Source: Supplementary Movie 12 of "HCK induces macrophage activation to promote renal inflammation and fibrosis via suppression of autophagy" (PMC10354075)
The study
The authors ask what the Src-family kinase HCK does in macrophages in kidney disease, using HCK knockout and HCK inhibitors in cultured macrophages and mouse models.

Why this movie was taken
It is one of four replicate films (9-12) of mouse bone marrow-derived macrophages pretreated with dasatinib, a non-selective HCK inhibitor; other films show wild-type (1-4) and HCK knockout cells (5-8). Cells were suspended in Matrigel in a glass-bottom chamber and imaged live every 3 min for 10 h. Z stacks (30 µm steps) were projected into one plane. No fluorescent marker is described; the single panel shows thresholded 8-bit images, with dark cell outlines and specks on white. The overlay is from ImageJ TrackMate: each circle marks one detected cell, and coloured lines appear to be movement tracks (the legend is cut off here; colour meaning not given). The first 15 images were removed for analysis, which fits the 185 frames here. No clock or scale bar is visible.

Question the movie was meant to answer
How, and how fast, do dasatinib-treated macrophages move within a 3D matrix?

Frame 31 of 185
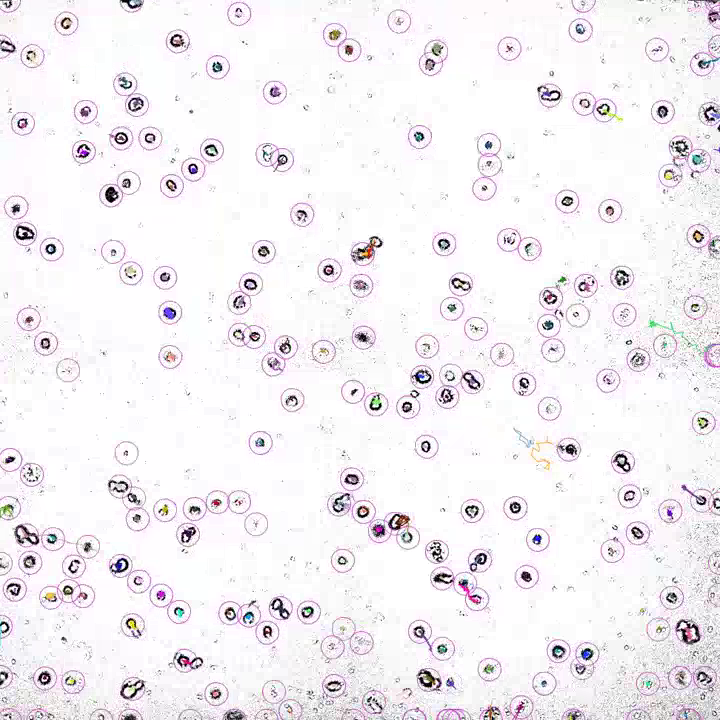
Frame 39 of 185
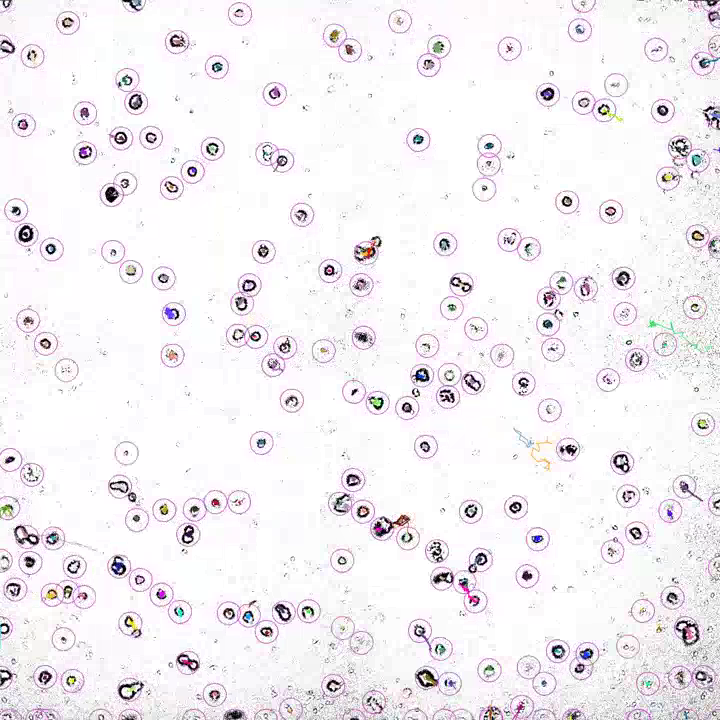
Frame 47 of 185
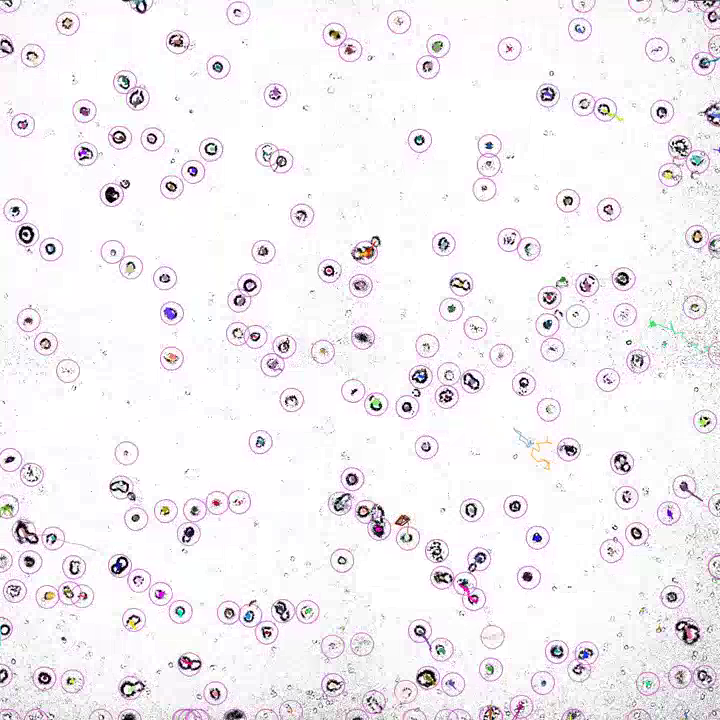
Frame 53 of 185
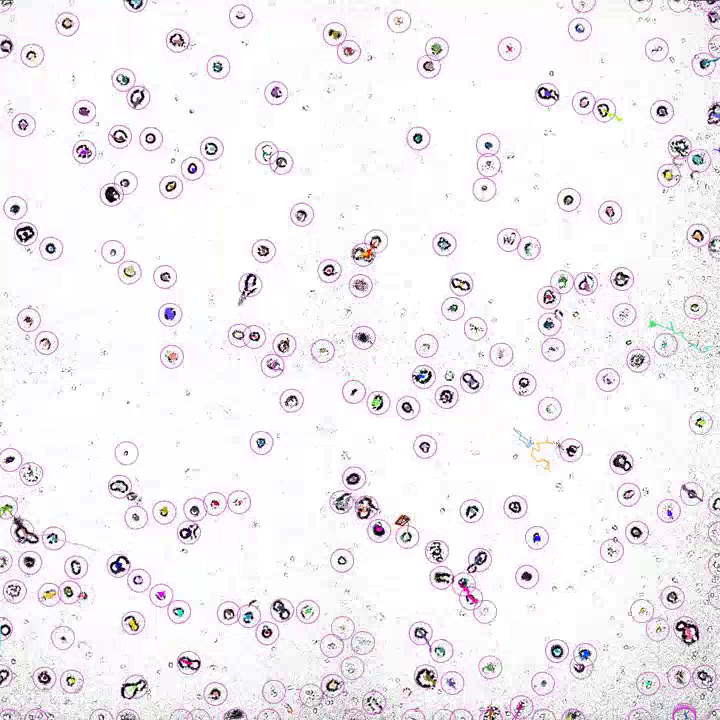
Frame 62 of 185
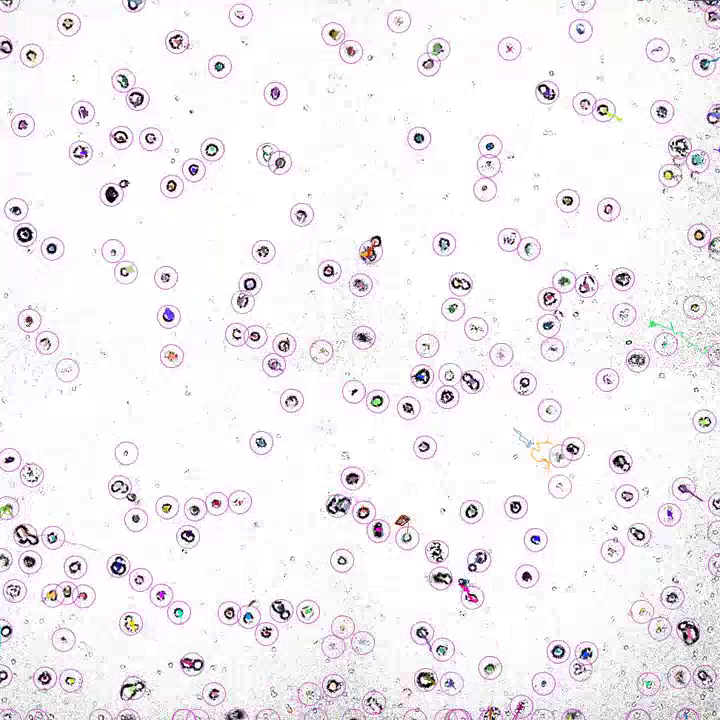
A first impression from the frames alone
A macrophage crawls from neighbour to neighbour and leaves each one intact. In the frames the large cell leaves its pocket, overlaps the first neighbour (about 37-47), arches to the second (48-53), bridges to the third (58) and stays there from about 62. The first two neighbours are left as compact rings almost in place, so neither was completely engulfed by or fused with the traveller. Inference: dasatinib-treated cells can couple protrusion and rear release when a cell surface, or gel softened around a cell, provides the route. Limited grip on or clearance of intact Matrigel could then be the bottleneck, not force. Depth is projected, so direct contact is not shown.

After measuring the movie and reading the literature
Macrophage hops along a row of neighbours
In one dasatinib film one macrophage overlaps three neighbouring cells in turn within about an hour and leaves the first two in place, but other drug-treated cells cross cell-free-looking gel and a test of 45 paths in two sister films shows no preference for neighbours, so ordinary movement through crowded gel explains it best.

The event is real, but it is one cell. A large macrophage, treated beforehand with the kinase inhibitor dasatinib, shifts around in a small pocket for about 100 minutes, then passes along three neighbours. It reaches forward, bridges two cells, draws in its tail, and repeats. Its projected path is 61 pixels in 69 minutes. If the tracking circles are 40 µm wide as the Methods state, that is about 105 µm at 1.5 µm per minute; this scale is inferred. Field drift is at most 1.6 pixels, and a blind search for moving objects ranked this cell first.

Two of the three neighbours are visibly left in place. The second hardly changes. The first shifts about 2 pixels and gains a small extra ring that remains to the end, so 'intact' is slightly too strong. At the third the outlines cannot be separated, so fusion or engulfment cannot be judged.

The first reader's explanation only partly holds. Protrusion followed by rear release is visible in this cell. That neighbours provide a preferred route failed its test: after rotating whole paths about their starts, none of 45 paths in two sister dasatinib films was significant, and the traveller itself gave 11-19%. A smaller figure, 1.6%, came from comparison with other starting cells, but this path was chosen by eye and starts in a dense row. That intact Matrigel is the bottleneck is also not supported. In Movie 9 at least four of the ten longest paths visibly cross apparently cell-free gel, and a second cell in this film covers 40 pixels between neighbours in 24 minutes. Depth is projected, so 'cell-free' is only apparent.

Partial repeats exist: that second cell in Movie 12, and one hop in Movie 10. No clear hop was found in one wild-type and one knockout film, which are harder to read.

The best reading is ordinary macrophage tunnelling or squeezing in a crowded gel, perhaps eased by gel loosened around cells. Bone-marrow macrophages are known to dig tunnels in Matrigel and shuttle in them; one wild-type and one knockout cell here retrace their routes. Contact, softening, grip and drug activity are untested.

The paper reports velocities only. The overlay does not join this journey into one track, a modest warning about crowded hand-offs. How far that affects the published speeds was not measured.

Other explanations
(1) Cell surfaces serve as substrate or attract the traveller, about 0.12. For: three pauses in turn; one further cell in Movie 12 and one in Movie 10 hop; against other starting cells the traveller's joint overlap is rare (1.6%), and one KO path gives p=0.044 (1 of 18 tested there, uncorrected). Against: own-start rotation 0.11-0.19, second Movie 12 mover 0.23, 0 of 45 in Movies 9-10. The traveller was hand-picked and starts in a dense row.
(2) The traveller passes above or below and overlap is coincidence, about 0.15. For: z-steps of 30 µm and projected cell spacing of only about 28 px. Against: shape changes and pauses coincide with each neighbour.
(3) Drift, threshold or tracker artefact, under 0.02: checks exclude it.
(4) Drug worn off, or a drug-insensitive minority: compatible with all of these and not testable, because cells were pretreated and no drug readout is shown.

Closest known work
Nearest, opened: PMC6706153: bone-marrow macrophages dig tunnels in Matrigel, shuttle back and forth in them and interact with tumour cells. Same: cell type, gel, live imaging, reused routes. What is left as new: one macrophage passing along three other macrophages and leaving two in place, after dasatinib, n=1.
PMC4594015 (opened): review; Hck loss lowers podosome-dependent mesenchymal but not amoeboid migration, so residual movement is expected. No neighbour routes.
PMC6262406 (opened): integrin adhesion can slow or support 3D macrophage migration, includes Matrigel. No neighbour routes in the passages read.
PMC6478854 (opened by keyword; abstract): macrophages drawn to contracting fibroblasts in fibrillar collagen; different cells, range and matrix.
PMC10427406 (abstract only): macrophages cross non-adhesive gaps between adhesive regions on a surface.
The original Hck 3D migration paper that the authors cite was not found in open search.

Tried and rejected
Drift or tracker artefact: rejected. Rotation tests for neighbour bias: negative, with low power per path, and some of the 45 paths are noise or identity swaps in a noisy film. The longest Movie 9 path (frames 36-81) was first read as open-gel travel; a check shows that it skirts two cells and swaps identity near frame 56, so it is withdrawn. Comparing mover counts between WT, KO and dasatinib was abandoned, because outline density and noise differ several-fold. In Movie 11 some rotation tests had no cell in reach of the path and are uninformative. Automated circle fitting failed on some targets; only fits at 11-12 px are used. A faint granular object in open gel in Movie 12, frames 64-125, was not counted.

